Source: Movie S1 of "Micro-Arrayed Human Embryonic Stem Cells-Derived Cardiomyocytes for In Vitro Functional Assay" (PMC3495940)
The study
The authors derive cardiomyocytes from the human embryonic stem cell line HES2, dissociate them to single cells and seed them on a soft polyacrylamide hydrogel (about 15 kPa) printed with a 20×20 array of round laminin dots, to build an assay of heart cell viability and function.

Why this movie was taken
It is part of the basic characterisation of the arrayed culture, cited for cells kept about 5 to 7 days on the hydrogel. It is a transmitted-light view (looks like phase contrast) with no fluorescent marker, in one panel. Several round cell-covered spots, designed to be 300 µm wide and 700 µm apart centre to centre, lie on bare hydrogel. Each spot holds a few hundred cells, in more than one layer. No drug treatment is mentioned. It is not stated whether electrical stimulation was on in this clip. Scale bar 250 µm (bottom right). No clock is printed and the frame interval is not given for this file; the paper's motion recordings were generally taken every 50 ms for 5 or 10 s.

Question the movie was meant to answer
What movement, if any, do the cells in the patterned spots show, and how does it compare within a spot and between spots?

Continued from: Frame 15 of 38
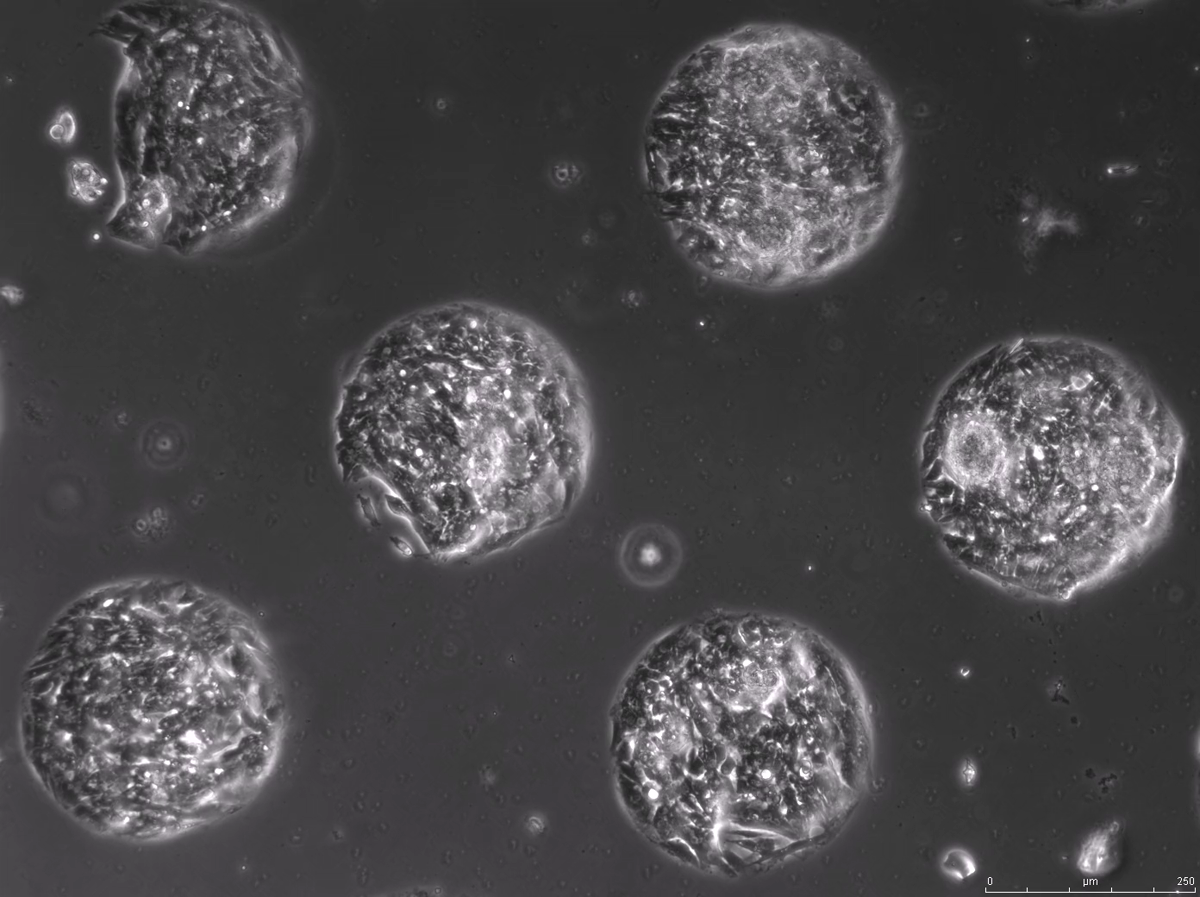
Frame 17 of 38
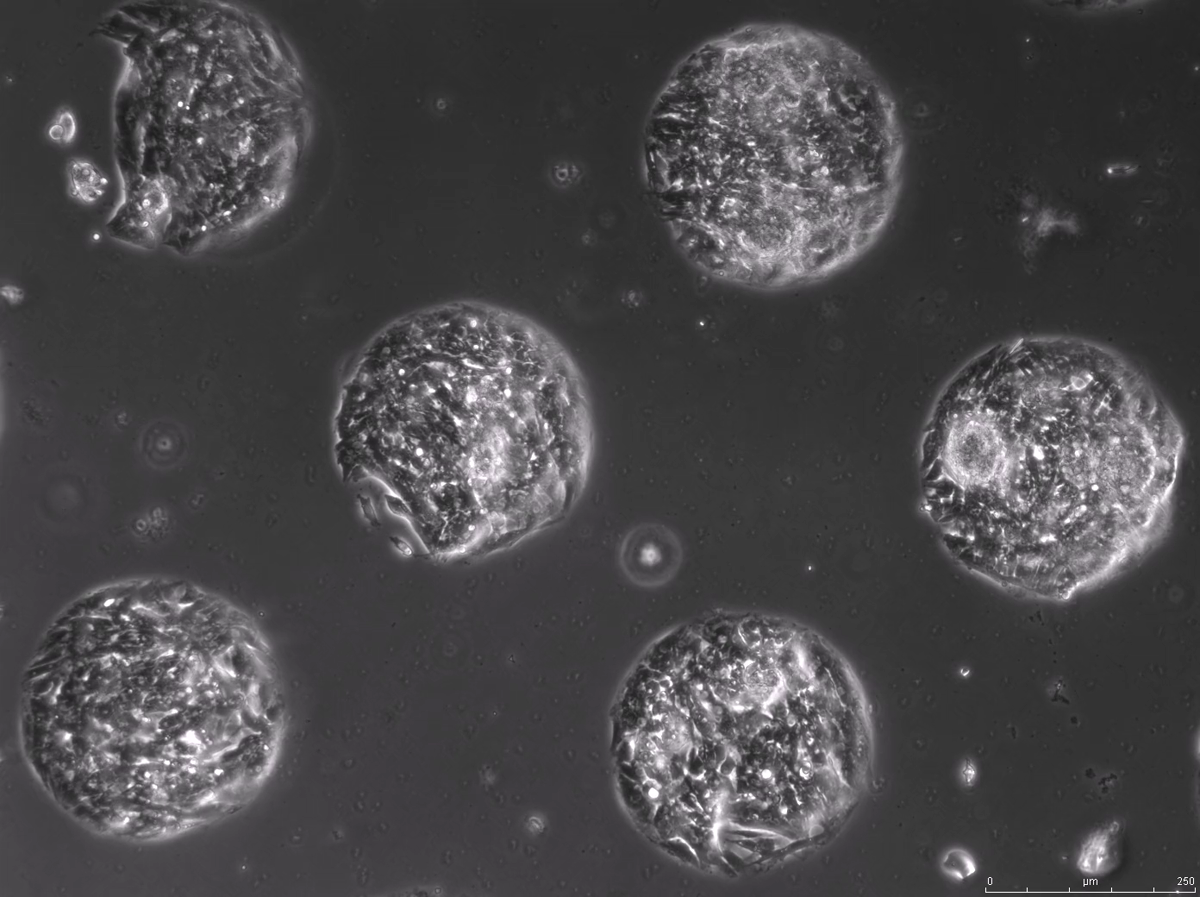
Cardiomyocytes in the central island relax and those in the bottom island then contract. In the first step the central island's cells move most of the way back outward and the lower-left island finishes its return. In the second, the central island settles, its pale patch becoming compact again as the tissue recoils, while the bottom island draws inward by under 2 µm, its third contraction at a spacing of six to seven frames. Displacement spreads through more than half of the bottom island but is small, so its cardiomyocytes may be fewer, less aligned or more firmly held than in the right-hand island.

The right-hand, upper-right, lower-left and upper-left islands rest, with cytosolic calcium presumably low. The right-hand island's narrow, sharp-rimmed mound is thus its resting form.

The bottom island contracts alone here, whereas at its first beat it started together with the upper-right island. This growing lead suggests that the two follow their own clocks, since a fixed delay after a common pulse would not change.

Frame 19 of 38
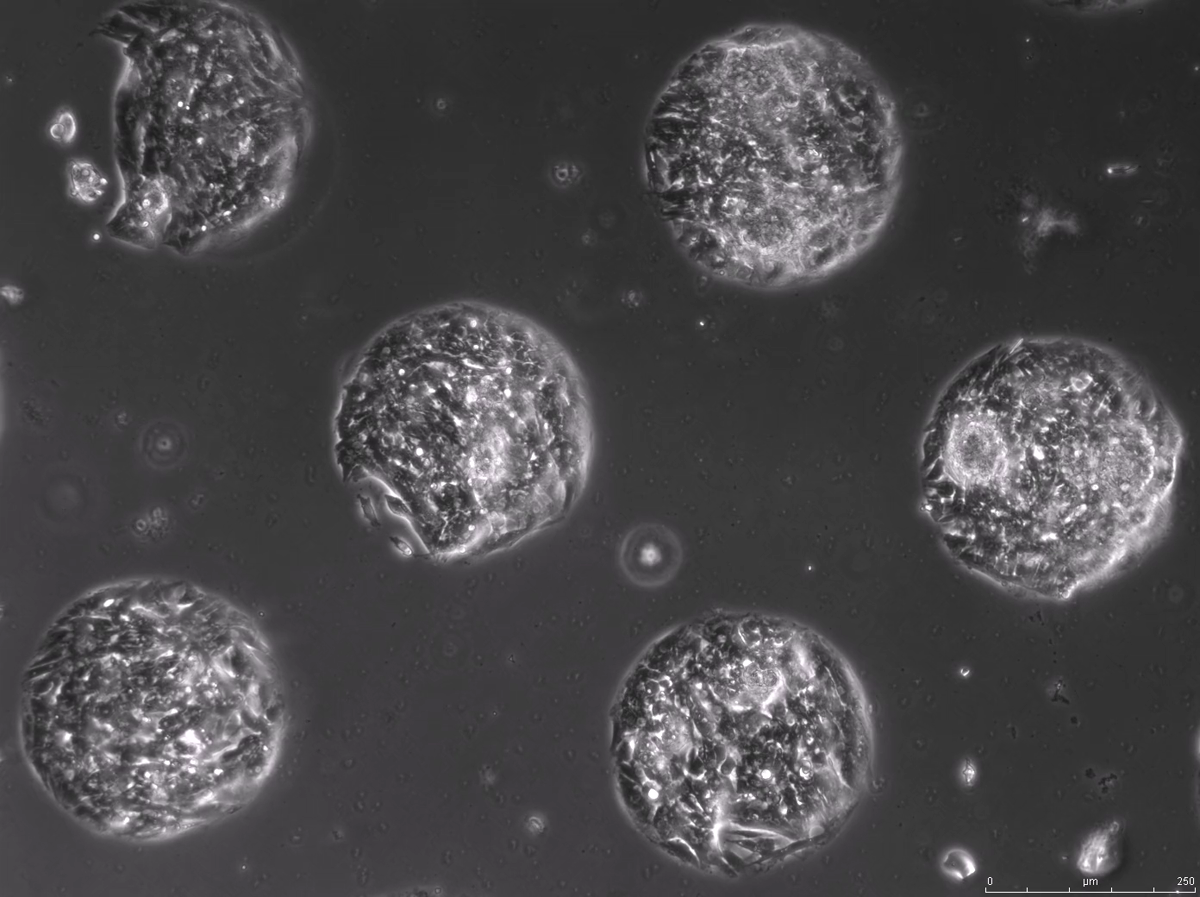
Cardiomyocytes in the upper-right and right-hand islands contract again, one step apart. The upper-right island's cells draw inward in the first step and stay shortened through the second, while the right-hand island shortens in the second, its mound and the small cells below it moving toward the island's middle. The lower-left island begins to shorten in that same step. These are the third contractions recorded for all three islands at roughly six to seven frames, so the rhythm is regular.

The bottom island lets go across both steps, completing its beat as the upper-right island begins to shorten. It started one frame ahead, having started together at the first beat, which strengthens the case for independent rhythms.

The central and upper-left islands rest. The two clusters beside the upper-left margin twitch again, by about a micrometre, while loose cells farther away stay put. They are not joined to any island by visible cells, so their own automaticity probably drives them.

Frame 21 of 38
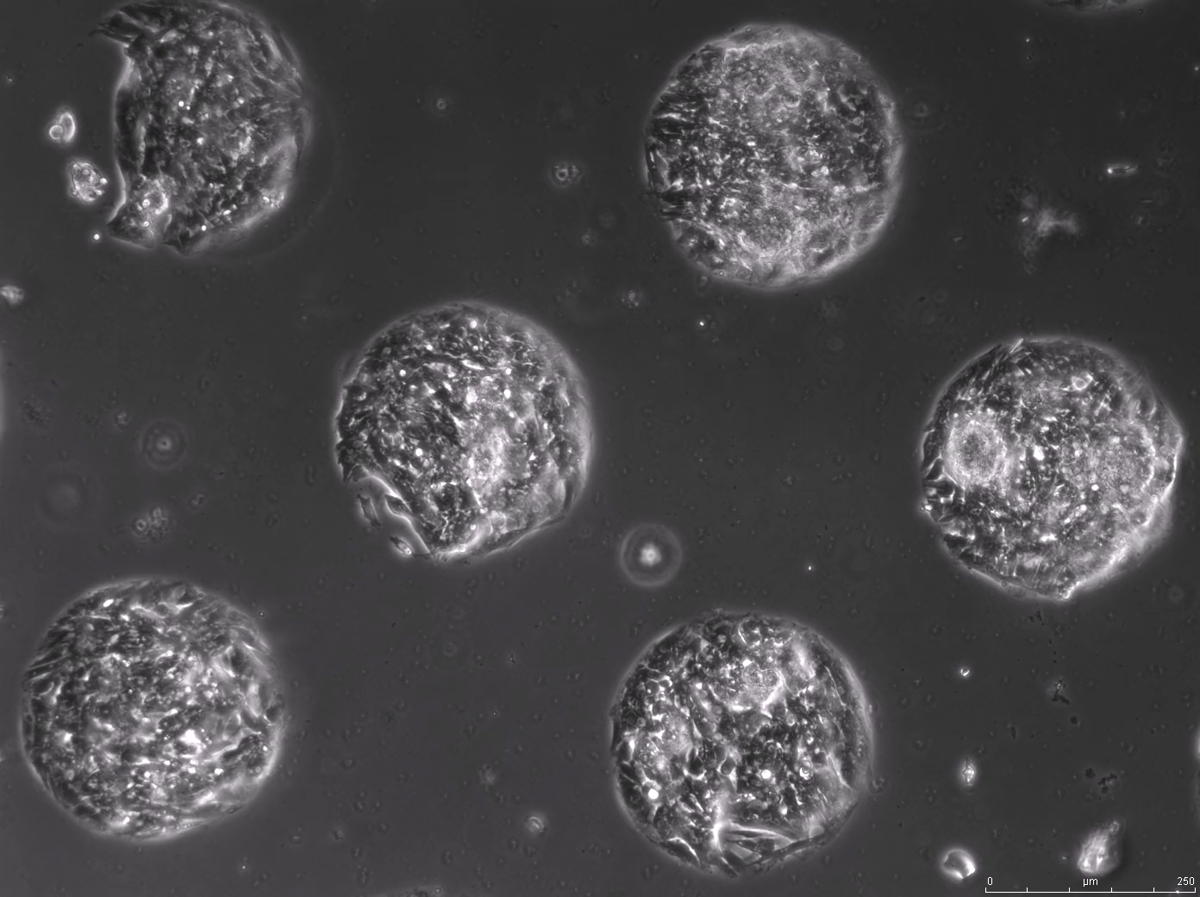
Cardiomyocytes in the central island contract as those in the right-hand and lower-left islands pass from full shortening into relaxation. In the first step the right-hand and lower-left islands reach peak inward displacement while the upper-right island recoils. In the second, the right-hand island releases most of its shortening, its mound tightening back toward the narrow, sharp-rimmed resting form, and the lower-left island has started to let go, its bright clusters fading as before. The central island draws inward in that same step, six to seven frames after its previous beat.

The upper-left island also begins to shorten, about ten frames after it last started. Its cycle is therefore clearly longer than in the other islands. If one pacing train drove and captured every island, they would share a period, so unequal periods point to separate pacemakers.

The bottom island rests. The upper-right rim and the right-hand rim return outward by about 1 µm with their tissue, showing that the gel recoils elastically after each pull.

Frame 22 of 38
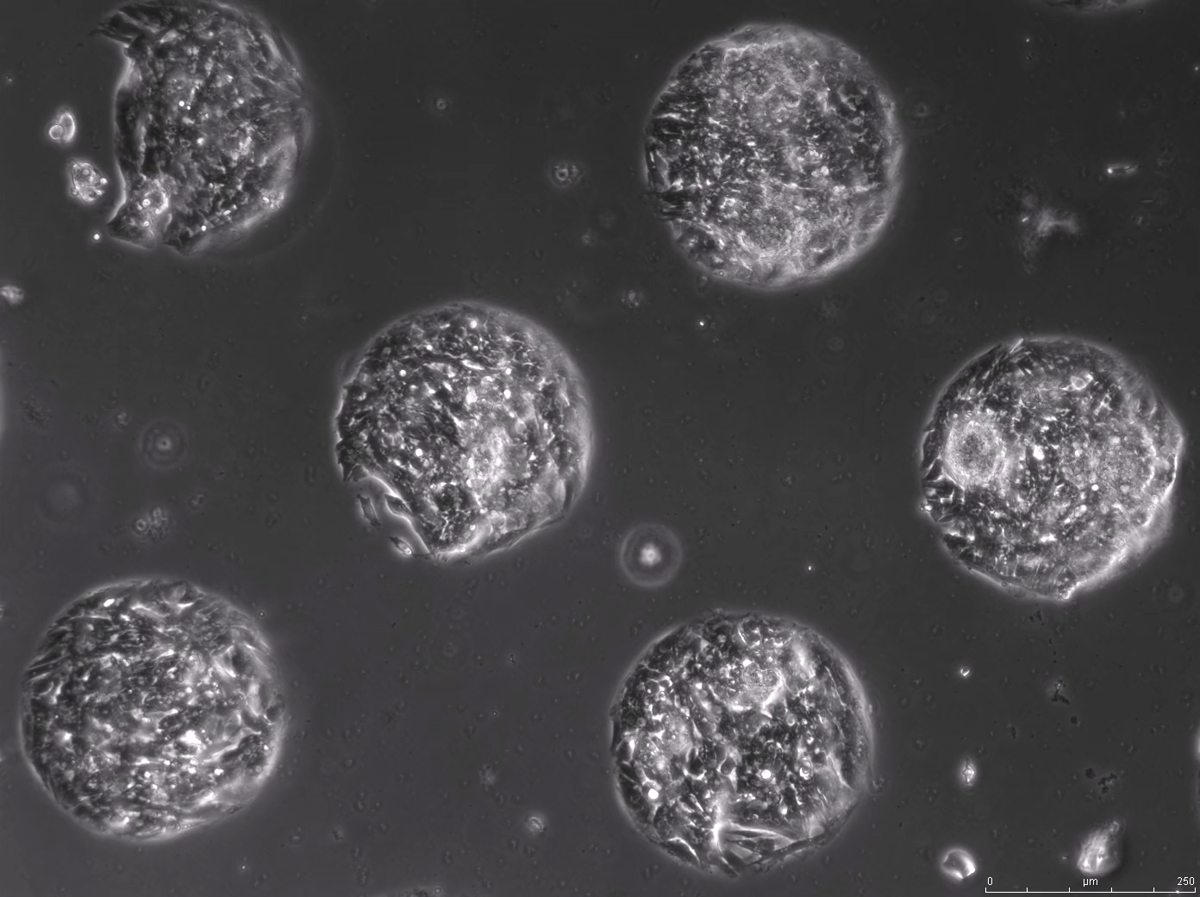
Cardiomyocytes in the right-hand and lower-left islands finish relaxing, while those in the upper-left island reach full shortening. Cells of the lower-left island move back outward by up to about 2 µm in this one step, a clear recoil as calcium is cleared and cross-bridges detach, and the right-hand island makes the last part of its return. The upper-left island's cells draw further inward, so its force is still building one frame after onset. That slower rise could reflect slower conduction, weaker cells or a softer mechanical path around its concave margin.

The central island stays shortened with little change, at the peak of its beat. The upper-right and bottom islands rest, and loose cells away from the islands hold still.

At this moment two islands are shortened, two are completing relaxation and two are at rest. Such a mixture at a single instant is what independent rhythms would produce, and the upper-left island's longer cycle makes one shared trigger hard to sustain.

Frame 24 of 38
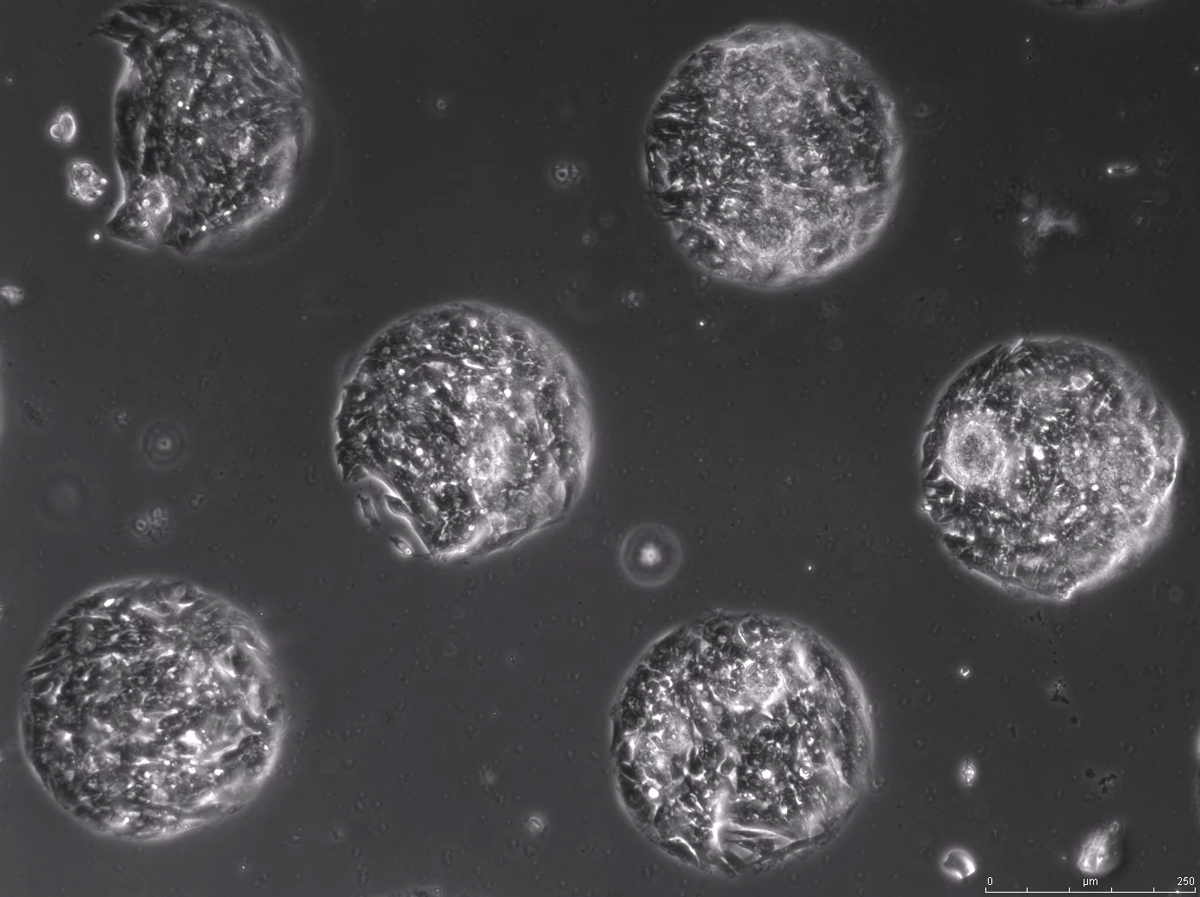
Cardiomyocytes in the central island relax and those in the bottom island contract. In the first step the central island's cells return outward almost completely, so its pale patch becomes compact again as resting tissue. In the same step the bottom island begins to draw inward, and it reaches full shortening in the next, with displacements up to about 2 µm and the dark gaps below its pale patch shifting with the surrounding cells.

The upper-left island relaxes across both steps. Its contraction occupied about three frames and repeats at about ten, so it is definitely beating, at a slower rate than the others.

The upper-right, right-hand and lower-left islands rest. The bottom island again contracts before the upper-right one, and its beats remain six to seven frames apart. The two loose clusters beside the upper-left margin also move, at their own shorter intervals, while other loose cells stay still. Activity without visible cell bridges shows that even small groups here can pace themselves.

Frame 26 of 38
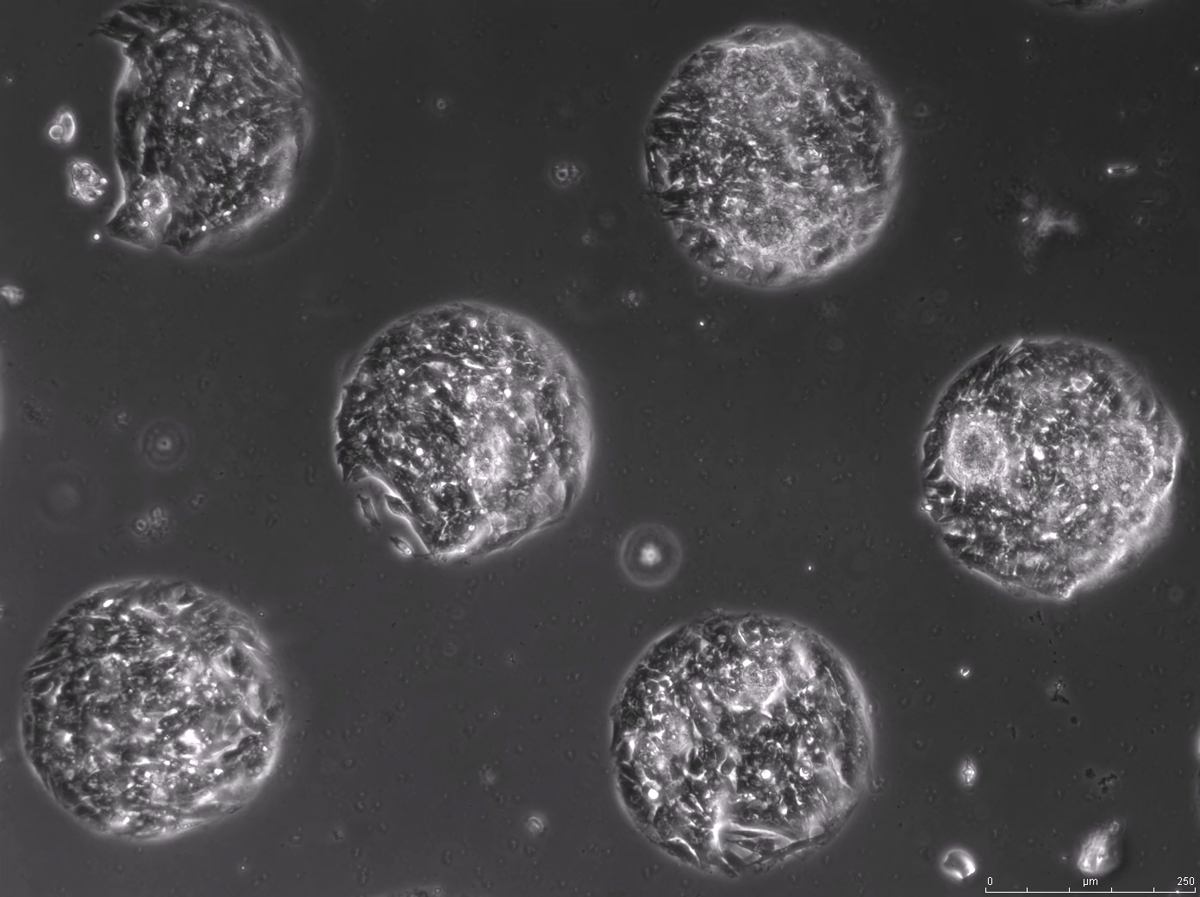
Cardiomyocytes in the upper-right, right-hand and lower-left islands contract again. The upper-right island shortens in the first step, its cells drawing inward by up to about 3.5 µm, and is still shortened in the second. The right-hand and lower-left islands then shorten together within one frame. The right-hand mound moves toward the island's middle, the small cells below it move further, and the rim comes in by about 1 µm. The bottom island relaxes in the first step.

Upper-right contractions keep a spacing of about seven frames, so pacemaking there is steady. At 50 ms per frame this would be one beat every 0.35 s, faster than the 0.75 to 3.9 s seen in other clusters of these cells (PMC8178324), so the real interval is probably longer.

The central and upper-left islands rest. The bottom island's lead over the upper-right island is now nearly two frames, having grown over successive beats. A fixed response delay after shared pacing would not drift in this way.

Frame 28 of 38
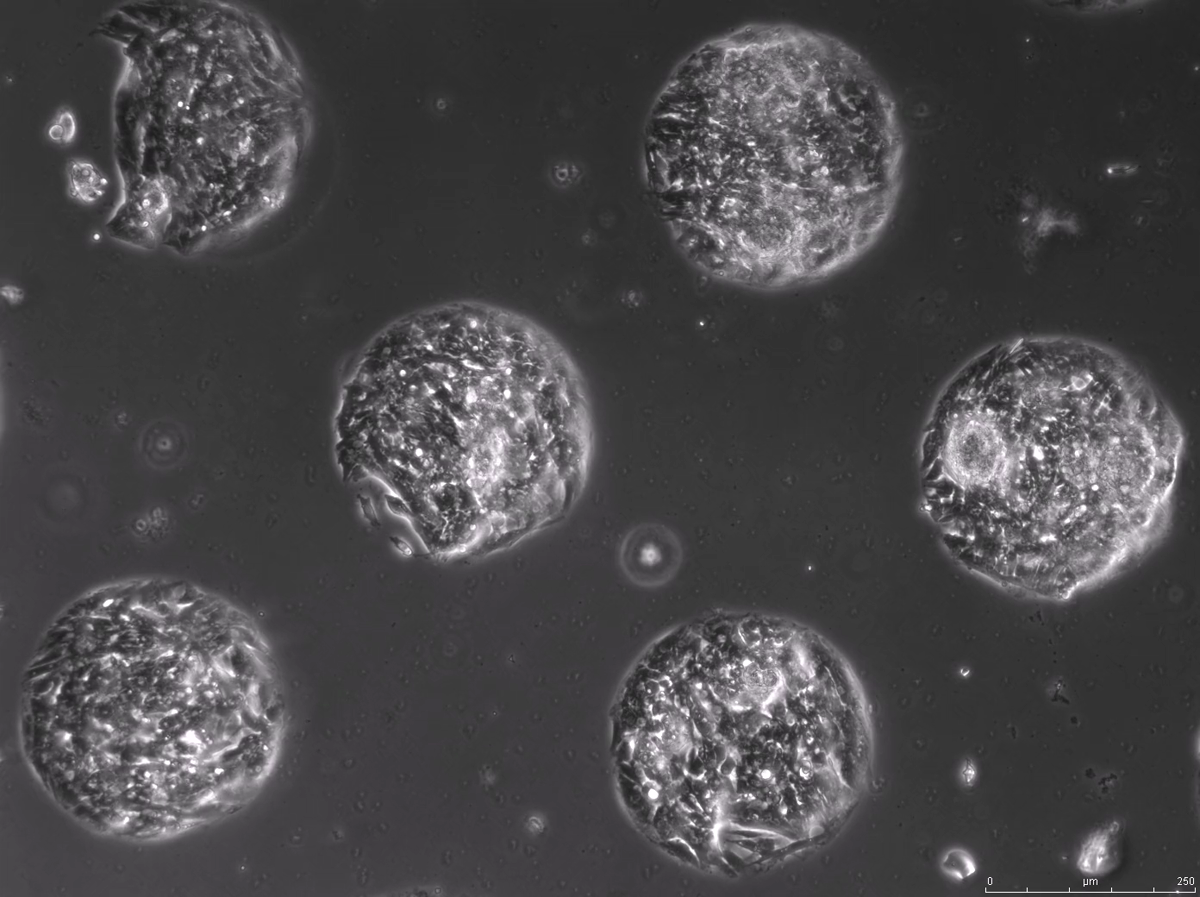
Cardiomyocytes in the right-hand and lower-left islands relax as those in the central island contract. In the first step the upper-right island recoils while the right-hand and lower-left islands hold their shortening, and the central island makes a very slight start. In the second, the right-hand mound and nearby small cells move back outward, the lower-left island releases more than half its shortening, and the central island draws fully inward by up to about 2 µm.

In every island the displaced form is inward and lasts two to three frames, whereas the outward form lasts longer. That fits a brief calcium-driven contraction followed by a longer rest, as in cardiomyocytes generally. Single stem cell-derived cardiomyocytes mostly spend longer relaxed than shortening (PMC3984432).

The bottom and upper-left islands rest. The central island follows the upper-right one by about three frames, less than the nearly four at their first recorded beats, so this offset is also drifting. The right-hand and lower-left islands now move almost together despite lying far apart.

